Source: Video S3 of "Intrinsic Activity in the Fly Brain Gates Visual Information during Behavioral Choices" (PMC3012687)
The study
The authors hold single Drosophila at a torque meter in a flight simulator, show moving patterns to the left and right eyes, and record yaw torque together with electrical activity (spikes and local field potentials) in the left and right optic lobes.

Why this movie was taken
It documents the recording preparation. A tethered wild-type (Canton-S) female, 3 to 4 days old in the paper's methods, is filmed with three miniature tungsten electrodes in its brain: one in each optic lobe and one reference between them. The electrodes are glued to the small clamp that holds the fly by a copper-wire harness fixed between head and thorax; the head is held still. This is ordinary light video in a single view, with no fluorescent marker. It is not stated whether the visual patterns are moving during the clip. No clock or scale bar is printed, and frame interval and playback speed are not given.

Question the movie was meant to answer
What do the fly's wings, legs and body do while it is tethered with the electrodes in place?

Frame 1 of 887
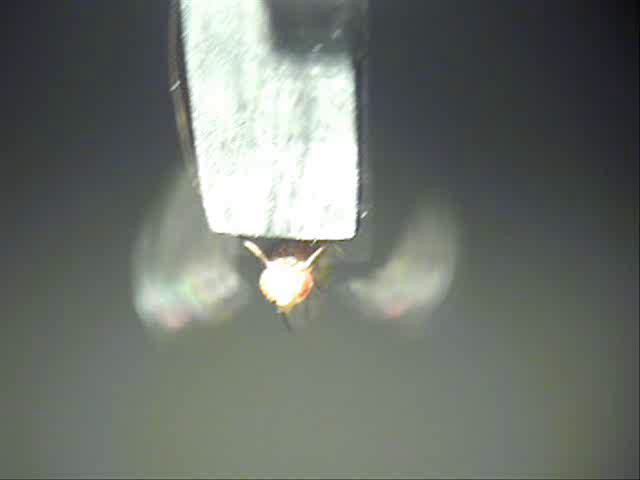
The fly is in tethered flight: both wings blur into broad fans on either side of the body, so the flight motor is running with the electrodes in place. In *Drosophila*, stretch-activated power muscles deform the thorax and drive the wings at about 200 beats per second, while motor neurons fire more slowly to keep the muscles calcium-activated. Small steering muscles adjust each wing's stroke, and left-right differences produce yaw torque. Visual motion is processed in the optic lobes behind each eye, and descending neurons carry the result to the thoracic motor circuits. The experiment records both ends of this pathway, optic-lobe activity and torque, to ask how signals from the two eyes relate to turning.

The small, overexposed body below the clamp is probably the head seen from the front, with reddish eye margins. The two pale rods meeting its upper sides are very probably the copper harness wires that hold the head: in the study's electrode-insertion clip the same two rods are already in place with a metallic sheen, and the electrodes are hair-thin dark wires pushed in beside them. No electrode is resolved here. A thin dark projection beneath the mouthparts may be a leg; in that other clip, legs swing out below and beside the head. The fan on one side looks fuller, but an oblique view or the clamp could cause this, so one frame cannot establish a turn. Neural activity and the visual stimulus are not visible here.

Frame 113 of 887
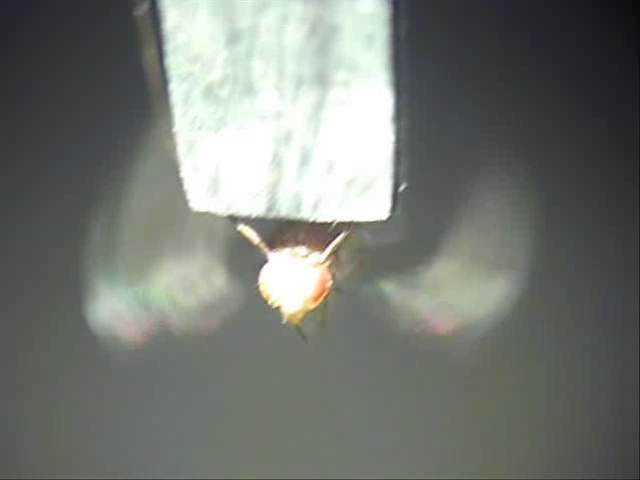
The fly flies without a visible pause: both wing fans persist in every view, so the flight motor probably keeps receiving steady drive from the thoracic motor neurons despite the electrodes in the brain. The first 23 frames are one repeated still and say nothing about movement. Head, clamp and fans all enlarge by about the same factor, which is the camera closing in and not a larger wingstroke. The fans are brightest along their lower margins, probably where each wing slows and flips at ventral stroke reversal.

The left-right difference in the fans persists, the pointed fan reaching roughly a tenth farther from the head. The lower margins of both fans waver slightly, mostly together, as small shared changes in stroke or the camera's sampling of the fast beat could produce. A lasting difference with no opposite change of the two wings fits viewing angle better than active steering, although a constant turning bias remains possible.

The head keeps its position against the clamp and the two harness wires. Fixing it removes the head turns that free flies use to stabilise gaze and helps keep the recording sites steady. The thin projection beneath the head shows no clear movement of its own, and no leg kicking is evident.

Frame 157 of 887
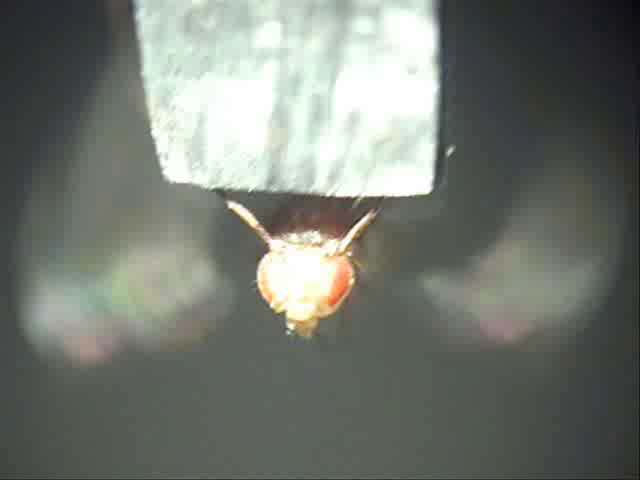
The fly keeps flying: both wing fans persist throughout the interval, with the same left-right difference, so there is no sign of a stop or a new steering manoeuvre. Head, clamp and fans again enlarge by about a third as the camera closes in, and this gives no evidence of a wider wingstroke.

The closer view supports the earlier reading of the head: pigmented compound eyes flank a pale face, with a short stub below that is probably the mouthparts. The two harness wires meet the upper head near the inner eye margins and keep their places on it, holding the head still as a stable recording requires. The optic lobes lie just beneath the eyes, but the much finer electrodes are not resolved.

The thin dark projection below the head fades over roughly the last ten to fifteen frames of the interval while staying beside the tip of the mouthparts, and the face sharpens at the same time. A leg lying behind the head and dropping out of focus explains this better than a quick leg withdrawal, which would have moved or shortened it first. Flying *Drosophila* usually hold their legs tucked, so a partly tucked leg is likely.

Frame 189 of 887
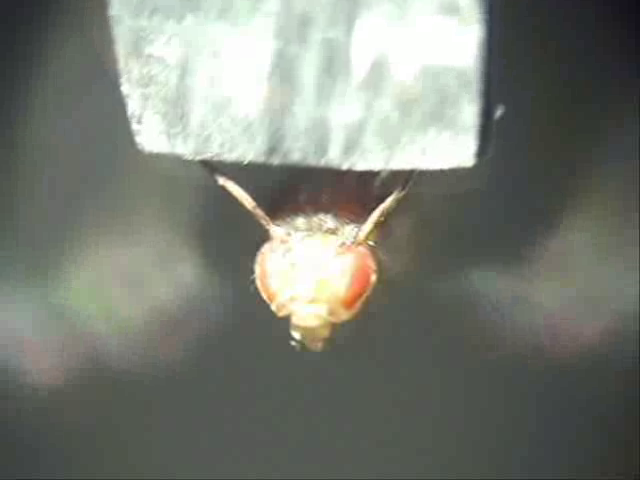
The fly keeps flying with little visible change. Both wings remain blurred in every view, and the bright lower parts of the two fans move apart by about a quarter, the same factor by which head and clamp enlarge. The stroke therefore probably keeps its relative extent, and the power muscles continue to receive enough motor-neuron drive to stay active. The outer wing paths now leave the field, so small steering adjustments by either wing would be harder to detect from here on.

The head stays fixed between the two harness wires, whose contacts beside the upper inner eye margins do not shift, so no slippage or head movement is visible near the recording sites. The mouthparts still hang below the face, with no clear proboscis extension beyond the enlargement.

A faint dark trace lingers beside the tip of the mouthparts early in the interval, where the thin projection was, and then is lost. This supports a leg still lying behind the head and out of focus over an active withdrawal.

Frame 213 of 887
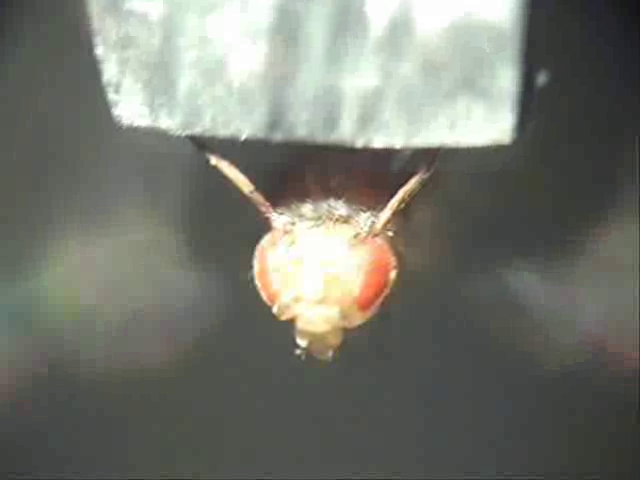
The fly continues its tethered flight without visible change. Both wings stay blurred at every sampled moment, so the power muscles are still active, and neither wing folds or pauses. Head and clamp both enlarge by about one sixth as the camera closes in, and the inner tip of the more sharply defined fan moves away from the head by a similar factor, so nothing points to a change in stroke. With more of each fan now outside the field, steering can no longer be judged from stroke amplitude.

The two harness wires keep their angles and their contacts beside the upper inner eye margins, so the head shows no slip or rotation under the continuing wingbeat. That stability matters because small movements of the fine electrode tips inside the brain could alter the recorded spikes. The mouthparts only scale with the head, giving no sign of proboscis extension, and no leg comes into view. The dark reddish-brown area behind the head is probably the thorax, but it is too blurred to show body movement.

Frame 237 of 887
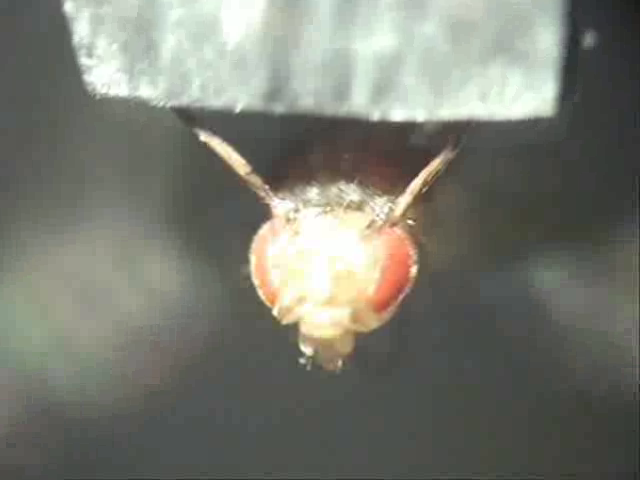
The fly keeps flying, and neither wing stops or folds, so the thoracic motor neurons are probably still keeping the power muscles active. Head and clamp enlarge together by about one sixth as the camera closes in. The blurred fans shift outward roughly in step, and their softer outlines give no reliable evidence of steering.

One compound eye shows a broader pigmented area than the other, in the same proportions throughout. Because the head is fixed, this cannot reflect a wing manoeuvre. A slightly oblique view or uneven lighting is likelier, and an oblique view would also help explain the lasting left-right difference between the fans.

The spacing of the two harness wires grows only as much as the head, with no visible slip where they meet it. The mouthparts stay short beneath the face, and no leg appears. The reddish-brown area between the wires remains best read as the thorax behind the head.

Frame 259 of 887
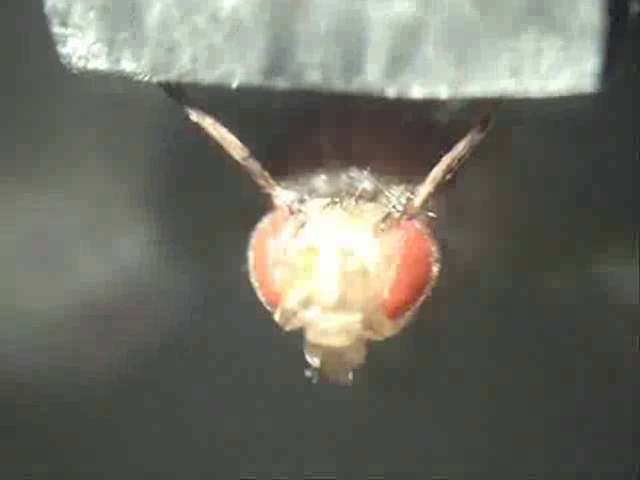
The fly is probably still flying, with the power muscles active: the fan on one side stays blurred throughout, with no wing folding into view. The other fan has almost left the field, so a stop by that wing alone could no longer be excluded. Both fans' faint inner margins retreat from the head somewhat more than the roughly one-seventh enlargement of head and clamp. A smaller ventral stroke could do this, but growing defocus of the wings is likelier, because the shift is gradual and occurs on both sides.

The sharper head shows bristles along its crown and beside the ends of the two harness wires. These landmarks keep their places relative to the wires, so the head is held steadily despite thoracic vibration, which is what stable recording sites need. The mouthparts scale with the face, so the proboscis shows no extension, and no leg appears.

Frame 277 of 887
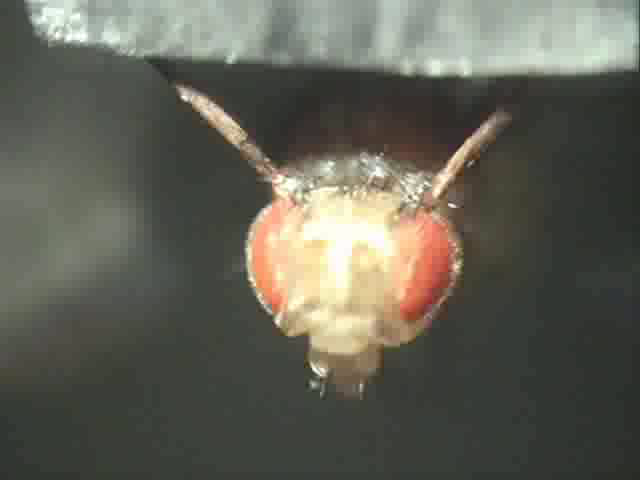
The fly is probably still flying: the one fan that remains in view stays blurred at every sampled moment, and no wing folds beside the head. The other wing has now left the field. In flies the power muscles move both wings by deforming a shared thorax, and a linkage across the scutellum couples the two wings mechanically (shown in soldier flies, PMC8629423), so the unseen wing is probably beating too. A clutch at the hinge has been proposed to disengage one wing, however, so this remains an inference. The visible fan's inner edge moves away from the head by about the same one-eighth as the head enlarges, so this interval gives no further sign of the smaller stroke considered earlier.

The harness wires spread by that same factor and stay beside the same bristles, so the head still shows no slip. The mouthparts scale with the face, without proboscis extension, and no leg appears.

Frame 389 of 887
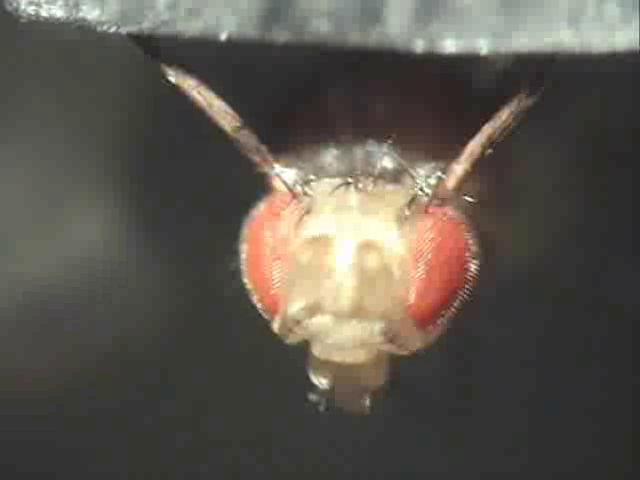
The fly is probably still flying: the wing fan that remains in view stays blurred at every sampled moment and no wing folds beside the head. Its brightness and outline flicker without a lasting shift, as expected if the camera catches a roughly 200-per-second beat at different phases, so this is no evidence of steering. The other wing remains unseen.

The camera's approach nearly stops partway through, which makes the head easier to judge. Over the steadier part, the eyes, mouthparts, crown bristles and the ends of the harness wires keep their relative positions, so the head shows no slip and the proboscis no extension. A thin dark line now emerges beside the inner end of one harness wire and enters the head at the upper inner eye margin, next to a shiny bead that may be glue. It matches the hair-thin electrodes of the study's insertion clip, so it is the best candidate yet for an optic-lobe electrode.

The sharper view resolves fine rows across the compound eyes, the facet lattice of the ommatidia that feed motion signals to the optic lobes beneath. The paired rounded bodies mid-face are probably the antennae, which sense airflow in flight; neither clearly moves. A faint projection beside one eye could be an arista or a leg.

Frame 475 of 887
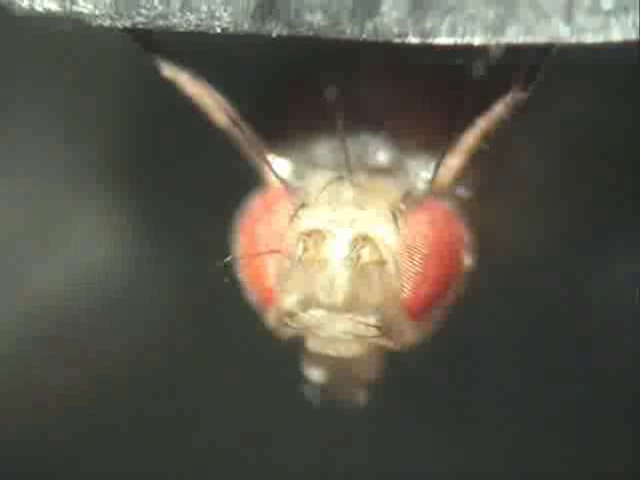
The fly is probably still flying, since the wing fan beside the head stays blurred and no wing folds into view; the other wing remains unseen. The head holds still against the clamp and both harness wires, with no slip and no proboscis extension.

Late in the interval the focus moves forward from the rear eye margins to the face, so newly visible structures are not new movements. The paired mid-face bodies now show the form of antennae, and a fine dark process crosses one eye, almost certainly an arista. The projection noted earlier beside that eye is therefore more likely its tip than a leg. In *Drosophila*, airflow on the arista rotates the outer antennal segment, and Johnston's organ neurons signal this to the brain as feedback for flight control. No such deflection is resolved here.

A straight, thin dark line now rises from the midline of the crown and passes beyond the head's outline. It stands where the reference electrode should enter, between the two optic lobes, and is straighter than the short curved bristles beside it, so the reference is a good candidate, though a long bristle cannot be excluded. A similar fine line lies beside each harness wire at the eye margins, as expected of the optic-lobe electrodes.

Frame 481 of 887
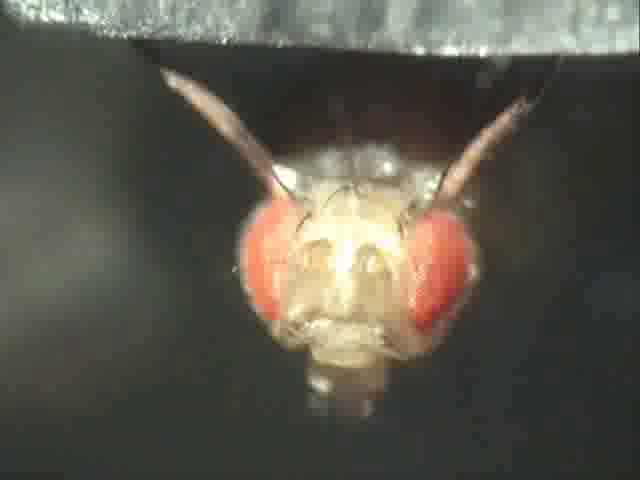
The fly shows no visible change in behaviour over these few frames. The one wing still in view remains a soft blur beside the head with no folded wing appearing, so flight probably continues; the other wing is still out of sight. Head, clamp and both harness wires shift together by the same small amount, which is movement of the view and not a head turn. The wires stay beside the upper inner eye margins, so the head shows no slip, and the mouthparts hang at the same length, without proboscis extension.

The arista across one eye, the upright line at the crown and much of the facet lattice fade almost together near the end. Such unrelated structures would not change at once, so this is lost image detail, and neither antennal movement nor a shift of the possible reference electrode can be read from it.

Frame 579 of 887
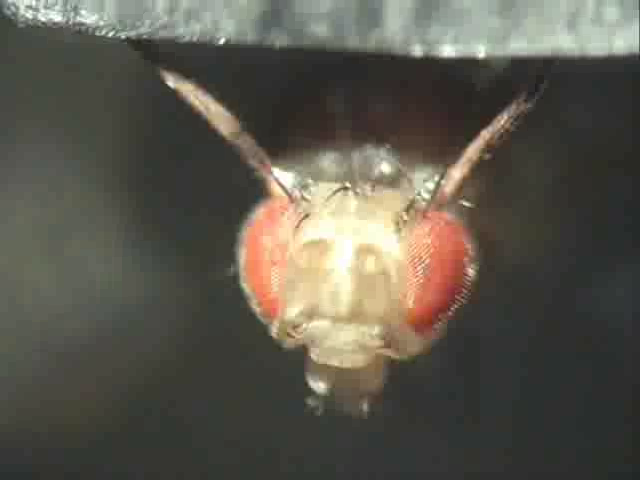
The fly shows no clear change in behaviour: the wing fan still in view stays a soft blur, varying slightly in brightness with no lasting trend, so flight probably continues, while the other wing remains unseen. Apart from small shifts of the whole view, the head holds its pose, and both harness wires stay beside the same bristles, with no visible slip. The glossy, rounded material behind the crown also keeps its place; it is probably glue holding head to thorax, which would block the neck muscles from turning the head.

The arista across one eye and the upright line at the crown return together and then fade together, while facets at the outer eye margin sharpen as focus moves back. Both therefore probably lie forward of that margin. A thin electrode leaving the brain toward the camera would do this as readily as a forward-pointing bristle, so focus alone does not decide between them. The antennae show no resolved deflection. The mouthparts keep their length, so there is no proboscis extension, and no moving leg appears.

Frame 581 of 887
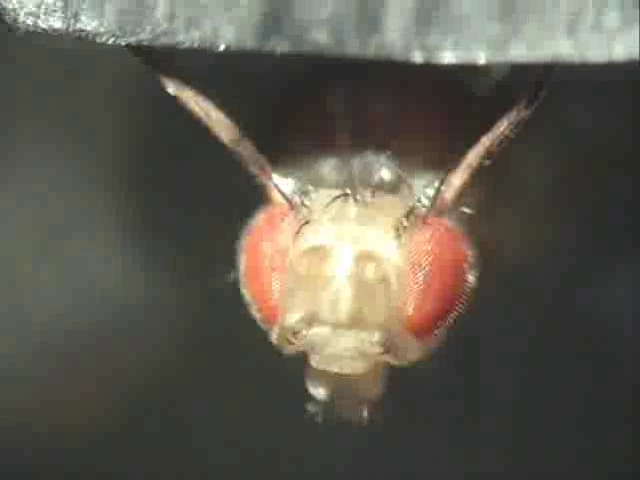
The fly shows no visible change in behaviour over these two frames, an interval too short to reveal a steering response. The wing still in view remains a soft blur with no folded wing appearing, so flight probably continues, although the second wing stays unseen.

The head, clamp, harness wires and glossy material behind the crown all drop together by the same small amount, so the whole preparation or the camera shifted and the neck muscles did not turn the head. Both wires stay beside the same bristles, again without visible slip. The mouthparts move down with the face and keep their length, so the proboscis does not extend. The antennae show no resolved deflection, and no leg appears.

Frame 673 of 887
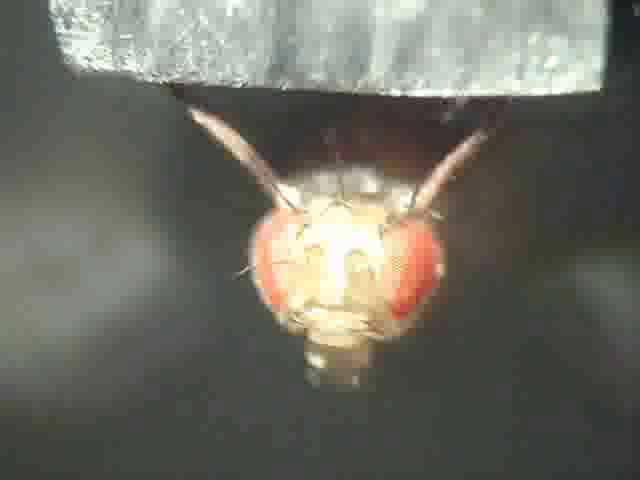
The fly is still flying, and its second wing can be checked again. As the camera backs away from about frame 661, a soft fan returns on the side that had been out of view, while the opposite fan stays blurred. This supports the earlier inference that both wings were beating, with the power muscles driving them through the shared thorax, although a brief stop of the unseen wing cannot be ruled out. Only the inner edge of the returning fan is visible, so the fans cannot yet be compared for steering.

Head, mouthparts and the spacing of the harness wires all shrink by about one-fifth, so the proboscis has neither extended nor retracted and the head shows no slip. The arista and the upright midline line at the crown sharpen together again as fine facets soften, which fits refocusing and not antennal movement. No leg appears below the head.

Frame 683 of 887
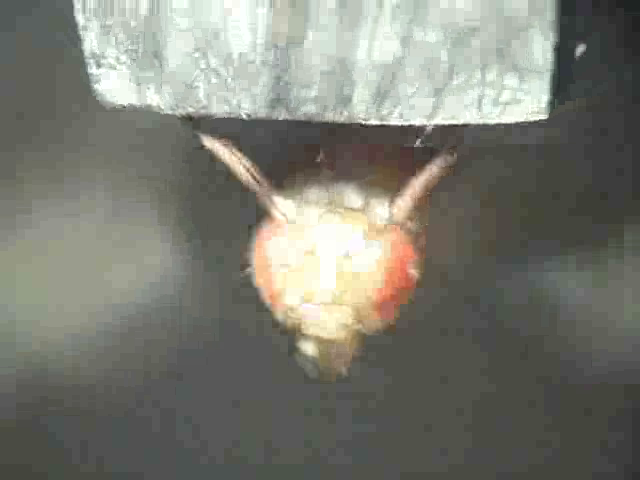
The fly keeps flying, with both wings now in view on either side of the head. Each stays blurred at every sampled moment and neither folds, so the power muscles are probably still driving both wings through the shared thorax. As the camera backs away, the inner edges of both fans draw toward the head by about the same one-eighth as the head and clamp shrink. The wings' inward reach therefore has not changed measurably, which favours defocus over a smaller stroke as the cause of the earlier retreat of these edges. The fan that looked fuller at the start still does, but the outer wing paths remain outside the field, so steering cannot be judged.

The harness wires draw together by the same factor and stay beside the upper inner eye margins, with no visible slip. As focus moves forward, a bright speck sharpens above the crown at the midline and a fine line with a bright end sharpens at the clamp's edge on one side; both lie in front of the head where electrodes leaving the brain would pass. The mouthparts look more tapered as facial detail blurs, but they do not lengthen, so proboscis extension is not evident. No leg appears below the head.

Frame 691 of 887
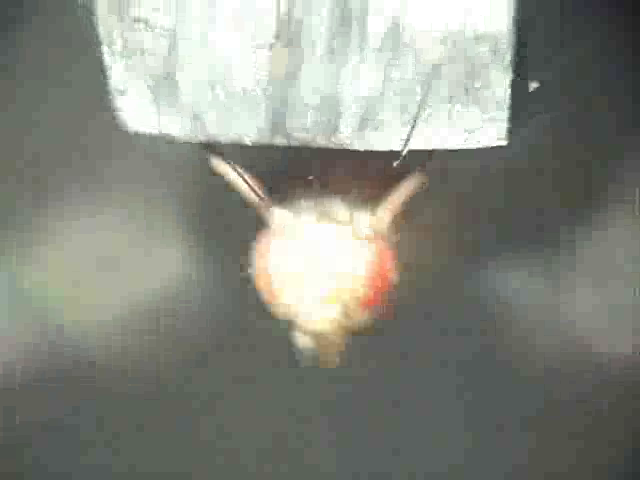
The fly keeps flying: both wings stay blurred at every sampled moment and neither folds, so the power muscles are probably still driving the thorax without a pause. As the camera backs away, the gap between the head and each fan's inner edge shrinks by about one-seventh, in step with head and clamp, so the stroke shows no measurable change. More of each fan is now visible and the old left-right difference remains, but the outer wing paths are still cut off and steering cannot be judged.

The harness wires keep their angles beside the eyes, with no visible slip. The fine line with a bright tip sharpens further in front of the clamp and points down toward the upper inner margin of the nearer eye, so it is probably the optic-lobe electrode of that side, although its last stretch to the head is out of focus. A second fine dark line runs along the opposite harness wire, as the other optic-lobe electrode would. The mouthparts shrink with the head and do not extend. The face is now too overexposed to judge the antennae.

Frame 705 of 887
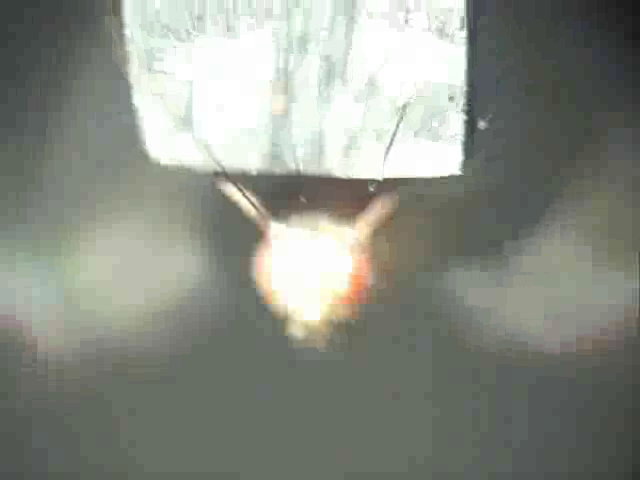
The fly keeps flying, with both wings blurred at every sampled moment and neither folding, so the power muscles are probably still driving the thorax without a pause. As the camera backs away, the inner edges of both fans draw toward the head roughly in step with the one-fifth shrinkage of head and clamp, giving no sign of altered stroke. The fans' lower margins, probably near ventral stroke reversal, return to view on both sides. One fan stays rounded near the head and the other pointed, but the outer paths remain cut off, so steering still cannot be compared.

The two harness wires keep their angles and spacing relative to the head, so the head shows no slip. The thin dark line along one of them now continues past it and over the clamp, which a harness wire's own edge would not do, so it is probably an electrode running toward the camera. On the other side, the bright glint now stands apart from the dark part of its fine line. As focus travels forward, different stretches of one wire probably sharpen in turn, so this need not mean two objects. The mouthparts do not extend, and no leg appears.

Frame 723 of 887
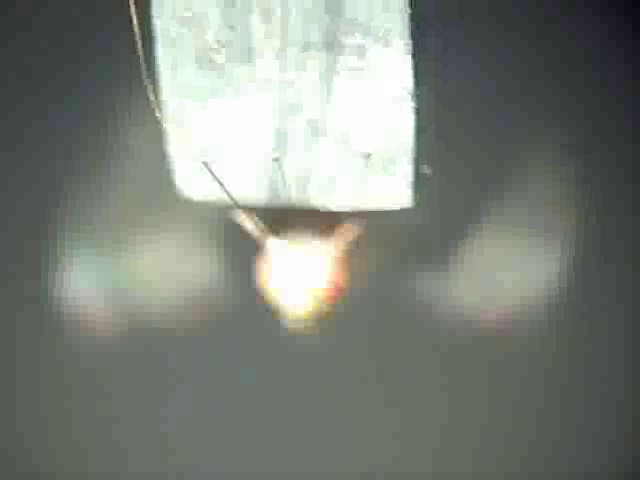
The fly keeps flying, and both fans have come wholly back into view, so the stroke can be compared across sides for the first time since the close approach. Their lower margins reach similar levels, and the pointed fan extends slightly farther from the head, by up to about a tenth, so no gross left-right difference in stroke reach is evident. One fan stays rounded near the head and the other pointed, as at the start. That constancy favours an oblique view over active steering, though a small constant bias could remain. Both fans shrink with the head, so the motor drive shows no visible change.

Three fine dark lines now stand in front of the clamp: one runs along a harness wire, one rises at the midline between the wires, and one lies on the far side, its lower part lost in glare. This is the expected arrangement of three electrodes, two in the optic lobes and one reference between them. The midline line continues the slant of the line seen rising from the crown and reaches about a head's width above it, too far for a bristle, so it is very probably the reference. The head holds its pose, and no leg appears.

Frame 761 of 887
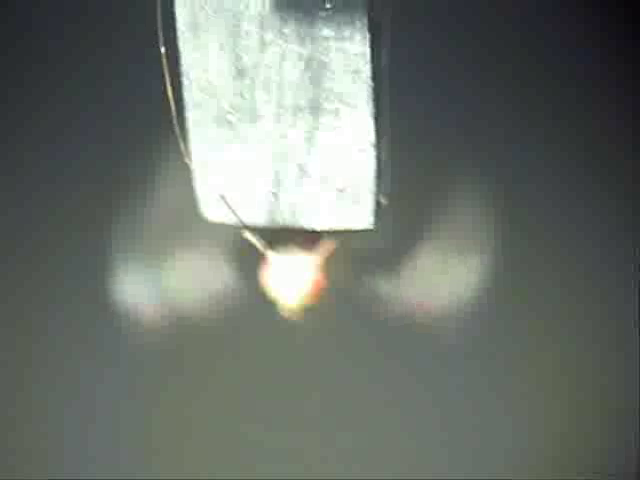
The fly keeps flying with no clear change in motor output. Early on, both fans shrink by about a quarter along with the head and clamp. The camera's retreat then nearly stops, and over this steadier stretch both outer wing limits hold their reach, the pointed fan still extending up to about a tenth farther from the head. In tethered *Drosophila*, a strong yaw turn usually raises stroke amplitude on one side and lowers it on the other. No such opposite shift appears. The lower margins of the fans only waver slightly, so the steering muscles probably hold a nearly constant setting, though torque from small or brief stroke adjustments could escape this view. The stable left-right difference fits an oblique view or a fixed bias.

The far-side mark on the clamp does not simply end there but joins a fine line sloping up toward the midline. It could be an electrode lead or a scratch. The two harness wires keep their angles, the head does not rotate, and no leg hangs below it.

